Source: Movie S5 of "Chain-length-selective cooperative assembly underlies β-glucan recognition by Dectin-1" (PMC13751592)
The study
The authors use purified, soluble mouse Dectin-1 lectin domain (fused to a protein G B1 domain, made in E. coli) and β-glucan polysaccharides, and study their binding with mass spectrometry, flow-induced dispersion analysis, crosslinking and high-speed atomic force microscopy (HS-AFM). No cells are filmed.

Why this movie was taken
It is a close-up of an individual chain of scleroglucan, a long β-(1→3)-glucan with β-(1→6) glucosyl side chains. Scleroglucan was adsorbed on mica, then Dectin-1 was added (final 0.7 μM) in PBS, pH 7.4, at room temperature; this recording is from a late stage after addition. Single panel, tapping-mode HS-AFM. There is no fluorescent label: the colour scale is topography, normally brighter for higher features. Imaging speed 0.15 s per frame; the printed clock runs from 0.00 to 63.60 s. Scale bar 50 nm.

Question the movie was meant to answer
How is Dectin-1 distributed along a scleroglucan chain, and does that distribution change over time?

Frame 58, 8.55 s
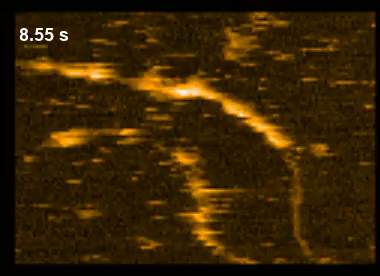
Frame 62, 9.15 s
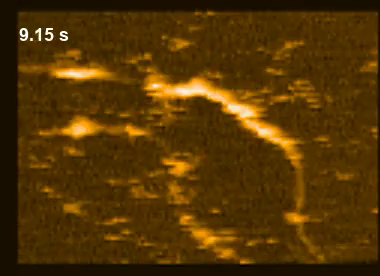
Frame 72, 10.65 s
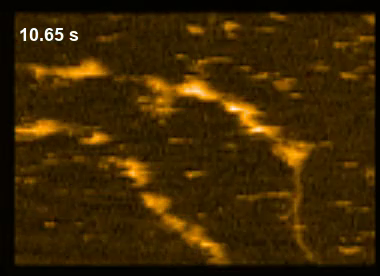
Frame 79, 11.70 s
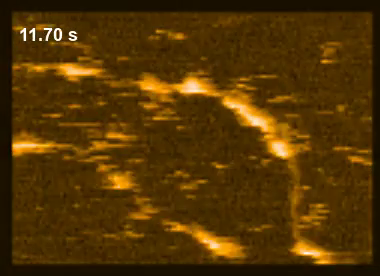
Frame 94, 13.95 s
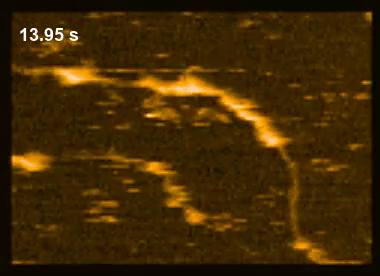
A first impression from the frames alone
Compact lectin patches keep returning to the same two spots on otherwise bare glucan. Seen: the spot nearest the large group is occupied at about 29.1-30.5, 38.9-47.6 and 49.7-56.0 s and again from 62.7 s. The lower spot is occupied at about 5.7-6.5, 49.8-55.1 and 57.6-60.3 s, with briefer patches at or near it at 9.15, 21.75, 34.50 and 36.30 s. The patches are compact, similar in size, and neither spread nor merge, even when both spots are filled for about 5 s. Inference: a regular β-glucan should offer near-equivalent sites, so repeated use of two positions suggests local preference (side-chain pattern, strand defect, exposed helix end, mica contact). Failure to spread from a filled spot also argues that one bound lectin is not enough to nucleate a group here. Some brief lower visits coincide with the second glucan nearby and may be chain contact.

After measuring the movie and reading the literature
Immune lectin keeps returning to fixed sugar-chain spots
On one surface-bound fungal sugar chain, 7 of 10 sustained lectin-sized blobs on a mostly bare stretch appeared at the same two places 19 nm apart, and chains in a second movie also show repeated landing places, though what makes those places special is untested.

Dectin-1 is thought to bind beta-glucan weakly alone and firmly beside neighbours. Cooperativity alone does not say where on a regular chain lectins should land. This movie offers a small test: about 40 nm of mostly bare scleroglucan between two lectin groups.

What is untested comes first. Nothing here changes the surface, the glucan's branching, the lectin or the tip force, so the cause of any site preference is open.

What is seen: a kymograph over all 425 frames shows compact blobs switching on and off. Of 10 sustained bouts, 7 sit at two positions 19 nm apart, four upper and three lower, with centres agreeing within 1.4 and 0.3 nm. The other three are diffuse or touch neighbouring structures. For the seven compact bouts, a uniform chain has p of 4e-5 to 2e-4, but they were selected. Using every bout, p runs from 0.0012 to 0.077 over six settings. S5 alone is therefore moderate evidence. A faint node on the thread stays fixed, so drift is not the cause. Clean mica beside the thread shows no such bouts.

Some details of the first reading fail: several brief visits are off-site, diffuse or beside the second chain, and the upper spot was joined to the large group for about 3 s.

Movie S4 gives the stronger support. After merging broken bouts, 35 of 49 have a same-place partner. There are 34 same-place returns against 10.2 expected, and 15 against 5.1 when gaps exceed 3 s. Three of four chains are individually significant at gaps over 1 s; the fourth, with three bouts, is not. Some off-chain paths near an untraced piece of chain also show repeats.

The best explanation, about 0.65, is fixed favoured positions on the adsorbed glucan. Side chains, strand defects and mica presentation cannot be separated, and a sticky mica point under the thread remains possible: Fig. S1 reports stationary spots on bare mica. The claim that one lectin cannot nucleate a group is not testable here.

Isolated spots lasted up to about 9 s, against 0.44 s reported for isolated Dectin-1 on laminarin. A different glucan or several lectins per blob could explain that.

The paper reports static clustering and credits cooperative recruitment, citing protein-free chains as a control. I found no recurrence test in its text, captions, supplement or Figs S1 and S4; the Fig. 9 image was unavailable. Searches found no earlier report.

Deciding experiment: kymographs of many chains, including chains that shift on mica, with glucans of defined branching.

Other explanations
(1) Chance on a uniform chain, about 0.07: S5 unselected p 0.0012-0.077; S4 pooled p <= 0.00025.
(2) Sticky mica point under the thread, about 0.13: Fig. S1 shows, and its caption states, a few stationary spots on bare mica; S1 also shows them. Clean mica beside the S5 thread has none >=0.9 s. In S4 most off-chain paths have 0-3 bouts, with single same-place pairs at B +18 and C -36; paths A +18 to +36 do show 3-7 bouts with up to 13 same-place pairs. Those lie where the upper part of chain B was not traced, so chain is likely but not proven.
(3) Second-chain contact, about 0.05 as main cause: flank 0.00 at lower bout 1 and 0.11 at bout 3, but 0.32 at bout 2.
(4) Growth outward from the large group, about 0.05 alone: fits the start of upper bout 2, not bout 3, which appears detached, nor the lower spot.
(5) The same molecule leaving and returning, about 0.05: possible for gaps of about 2 s; unlikely for the 43 s gap at the lower spot.
(6) Drift, registration, repeated frames: excluded by the node and frame differences. Tip effects alter occupancy in HS-AFM but do not obviously fix positions.

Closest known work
Nearest: PMC13751592 (source, opened). Same: movie, system, non-uniform occupancy, repeated binding on laminarin. Left as new: whether the same place on a scleroglucan chain is reused after emptying.
PMC7915573 (opened in passages): Dectin-1 affinity varies with glucan length and branching; cooperative oligomers; renatured glucans can be branched or circular. Makes site differences plausible; no single-chain mapping.
PMC7496922 (opened in passages): HS-AFM occupancy of designed streptavidin sites with tip-induced loss. Similar traces, engineered sites.
PMC8390518 (search abstract only): cellulase tracking on cellulose; a different, processive system.
Eight searches found no report of repeated use of fixed Dectin-1 sites on one glucan chain; they cover open papers' titles and abstracts only.

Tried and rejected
Coupling between the spots: 39 jointly filled frames against 19.7 expected, but few bouts, nearly all late; not claimed. Thread bends or the bright node as the cause: the lower-spot bend is slight and the node lies between the spots. First S4 test on all short events replaced because threshold break-up inflates repeats; the later test merges bouts before counting. S4 chain B gave p = 0.12 in that first test and C, A and D were below 0.01; in the merged test B is 0.0015 and D 0.26. Per-chain ranking therefore depends on the event definition; the pooled excess does not vanish in the gap settings tried. 'One bound lectin cannot nucleate a group': not testable, since molecules per spot are unknown and only two sites were seen. Footprint 63-75 nm2 against median 68 nm2 on laminarin does not fix a count.

